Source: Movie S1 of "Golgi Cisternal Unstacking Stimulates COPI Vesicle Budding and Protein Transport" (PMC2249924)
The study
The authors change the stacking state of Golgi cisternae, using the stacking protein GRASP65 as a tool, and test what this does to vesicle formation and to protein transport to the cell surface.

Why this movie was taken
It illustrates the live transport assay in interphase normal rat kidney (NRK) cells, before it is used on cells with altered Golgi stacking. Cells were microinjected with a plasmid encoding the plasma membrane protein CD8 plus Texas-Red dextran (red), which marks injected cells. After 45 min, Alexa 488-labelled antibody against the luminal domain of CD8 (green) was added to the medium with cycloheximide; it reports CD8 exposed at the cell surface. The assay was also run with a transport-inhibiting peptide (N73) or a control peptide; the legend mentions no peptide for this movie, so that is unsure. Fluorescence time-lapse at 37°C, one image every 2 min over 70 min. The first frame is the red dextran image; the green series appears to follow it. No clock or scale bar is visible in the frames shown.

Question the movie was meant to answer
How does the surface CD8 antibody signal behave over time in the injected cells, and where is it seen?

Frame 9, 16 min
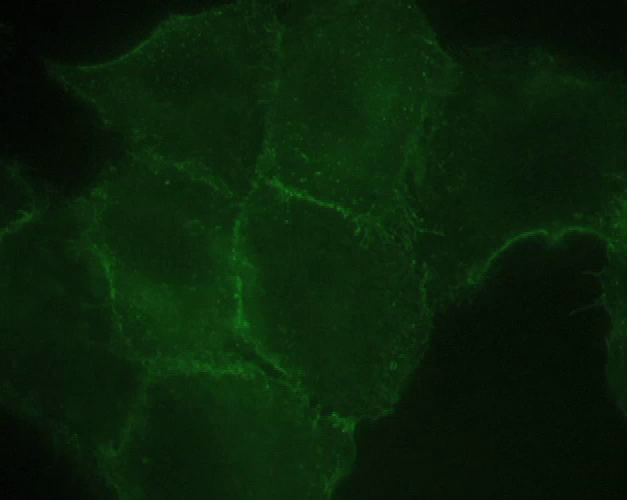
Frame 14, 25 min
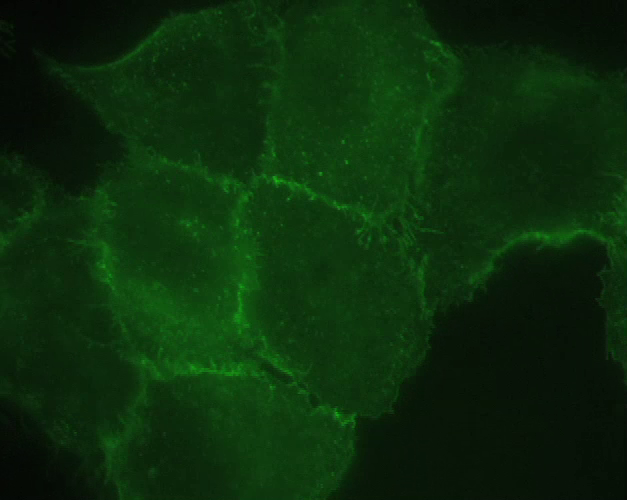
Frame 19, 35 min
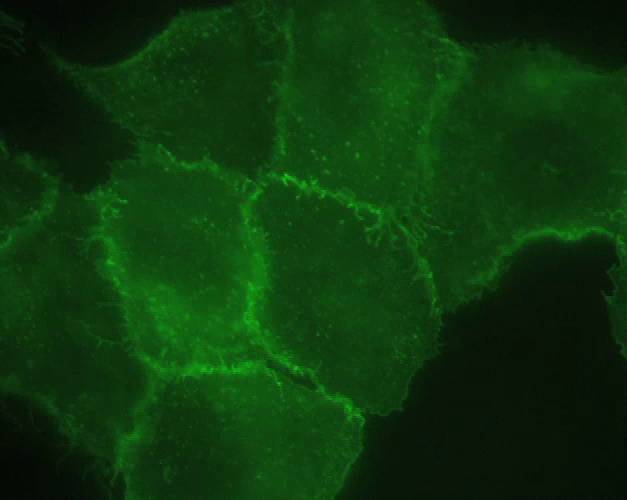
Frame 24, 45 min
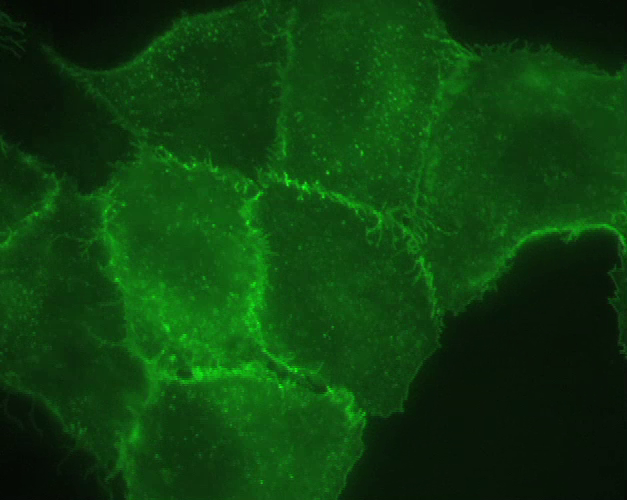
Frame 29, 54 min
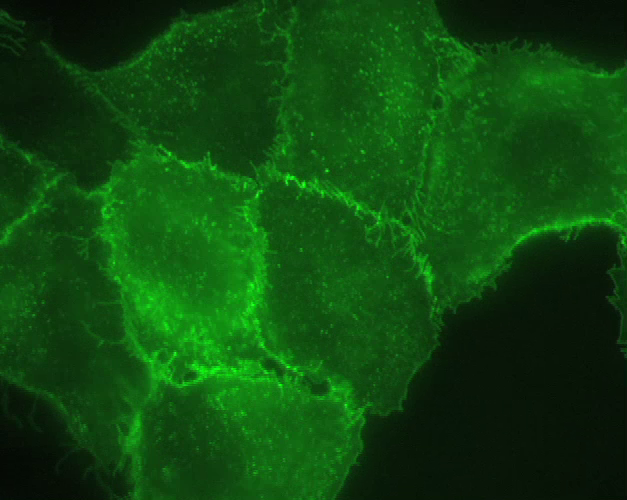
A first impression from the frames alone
Cells follow differently shaped CD8 time courses, with one apparent overtaking. Seen: the right-hand cell body is darker than the upper-middle cell early (about 16-21 min), yet it catches up and looks at least as bright by 60-70 min. The earlier notes record the central and upper cells slowing while the right-hand and left-central cells keep gaining. Inference: all cells share the same antibody and illumination, so slow antibody binding alone should give similar normalised curves. A change of rank points to something cell-specific, such as ER exit, Golgi transit, the size of the pre-made pool, incomplete cycloheximide block, or recycling. It would make single-cell curve shape a more useful readout than mean intensity. Changes in cell thickness, focus or field illumination are alternatives.

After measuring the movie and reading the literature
Neighbouring cells show CD8 on different schedules
In one field of seven measured cells, four slowed down and one clearly sped up in gaining the CD8 surface signal, so that one cell that began among the dimmest overtook two brighter-starting neighbours in the last part of the 70-minute movie, although the average of all seven rises almost in a straight line.

The cause of what follows is untested: nothing in the file separates surface arrival from total CD8, and model fits did not choose between causes.

The overtaking itself is real, in one cell of one movie. The right-hand cell has about half the signal of the upper-middle cell at frame 9 (13.9 against 26.9) and is about 10% brighter at frame 36 (86.7 against 78.7). It passes the central cell slightly earlier. Forty of forty random shifts of the outlines keep both ranks, and background choice does not move the crossing. The lead is small, and uneven focus flicker of a few grey levels occurs.

The wider pattern is more informative. Of seven cells, four slow to 0.49-0.66 of their early rate. One, the right-hand cell, clearly speeds up (1.59). Two are near straight, with a sign that depends on background. The change of shape follows cell borders and is similar across five parts of the right-hand cell. At equal grey level the right-hand and upper-middle cells have opposite trends, so display scaling cannot make it. Its rim, however, runs ahead of its body, so geometry or antibody access may contribute.

The paper plots the mean. My seven-cell mean reproduces the red control-peptide curve of Fig 2B, dips included (r=0.9998), so the movie very probably comes from that run. The nearly straight mean (R2 0.997) hides curves that bend in different ways. The authors write that the slope is independent of the starting point. In this field that fails for at least five of seven single cells. It does not overturn the unstacking effect, which rests on 34 and 44 cells in three experiments; it advises comparing cells in matched windows.

One shared curve shape does not fit, which argues against uniform antibody binding as the only cause. I prefer cells caught at different stages of CD8 expression, at 45%. Identical rates with different starting distributions fit at 1.75%; but different rates fit at 1.94% and leaky synthesis at 2.05%. The right-hand cell needs most CD8 upstream in near-equal fits (0.74-0.98), whereas the decelerating cells are almost unconstrained. Daughter cells in Movie S2 rise alike and do not cross, which agrees but is one pair under another condition.

Variable start is expected with injected plasmid and the authors allow for it. Cell-to-cell variation in receptor traffic is published (PMC5659801). This is a modest caution about one assay. CD8-GFP for the total pool, and cells with CD8 already exposed for binding, would decide.

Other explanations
1. Cell-specific ER-exit or Golgi-transit rates (20%). For: fits at 1.94% with common pools. Against: not needed; slightly worse fit, not decisive.
2. Cell-specific residual synthesis or incomplete cycloheximide block (15%). For: R still gains faster late; fits at 2.05%. Against: a finite pool fits R at 1.5%. Not testable here.
3. Endocytosis/recycling and re-labelling (7%). For: puncta increase late. Against: R regions behave alike. Not tracked.
4. Focus, thickness or spreading (8%). For: uneven dip at frame 33; R rim differs from body. Against: uniform shape inside R, sharp change at cell borders. No z-data.
5. Unequal antibody access to apical and basal surfaces or cell-cell contacts (5%). Not tested; R has the largest free edge, which brightens early, so access could differ between rim and body.
6. Uniform slow antibody binding alone: with CD8 already exposed it predicts one shape for all, which fails. It may still shape every curve.
7. Injection dose or route. Cytoplasmic dextran against mid/late: Spearman 0.82, p=0.023, n=7, against end signal -0.93; among five cells read as nuclear-injected only -0.6 with curvature, p=0.28. Uncorrected for several comparisons, nuclei saturated, glow contaminates; and Fig 2A shows that UL too has a bright nucleus, so my injection grouping was partly wrong. Not relied on.

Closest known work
Nearest opened: PMC5659801 (passages): live single-cell imaging and modelling show EpoR transport kinetics vary strongly between cells. Same: neighbouring cells differ in receptor traffic kinetics. Different: EpoR turnover and ligand uptake, not first surface arrival of CD8 after plasmid injection.
PMC2249924 (source; opened): same data; mean only.
PMC11152573 (passages): ER-exit kinetics in individual cells by synchronised release; no overtaking in the passages read.
PMC4701983 (passages): review citing this CD8 assay; no single-cell curves in the passages read.
PMC4828701 (abstract only): controlled injection volume in single cells; not surface transport.
Left as new: only that in this assay's own control field the seven-cell mean is nearly straight (R2 0.997) while 4 of 7 cells decelerate and 1 of 7 clearly accelerates.

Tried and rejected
Rejected as the cause: display curve (matched-level slopes; linear match to Fig 2B), static illumination field, saturation, background choice, outline placement, uniform binding alone, time-shifted copies of the UM curve up to 15 min (R still 5% off).
Tried and failed to decide: pools, rates and synthesis models.
Withdrawn: that two or three cells accelerate (only R is robust to background), and that the fitted pool shares rank the cells by stage.
Set aside: the dextran correlation. Ten searches found no report of this overtaking; they cover titles and abstracts of openly licensed papers only.

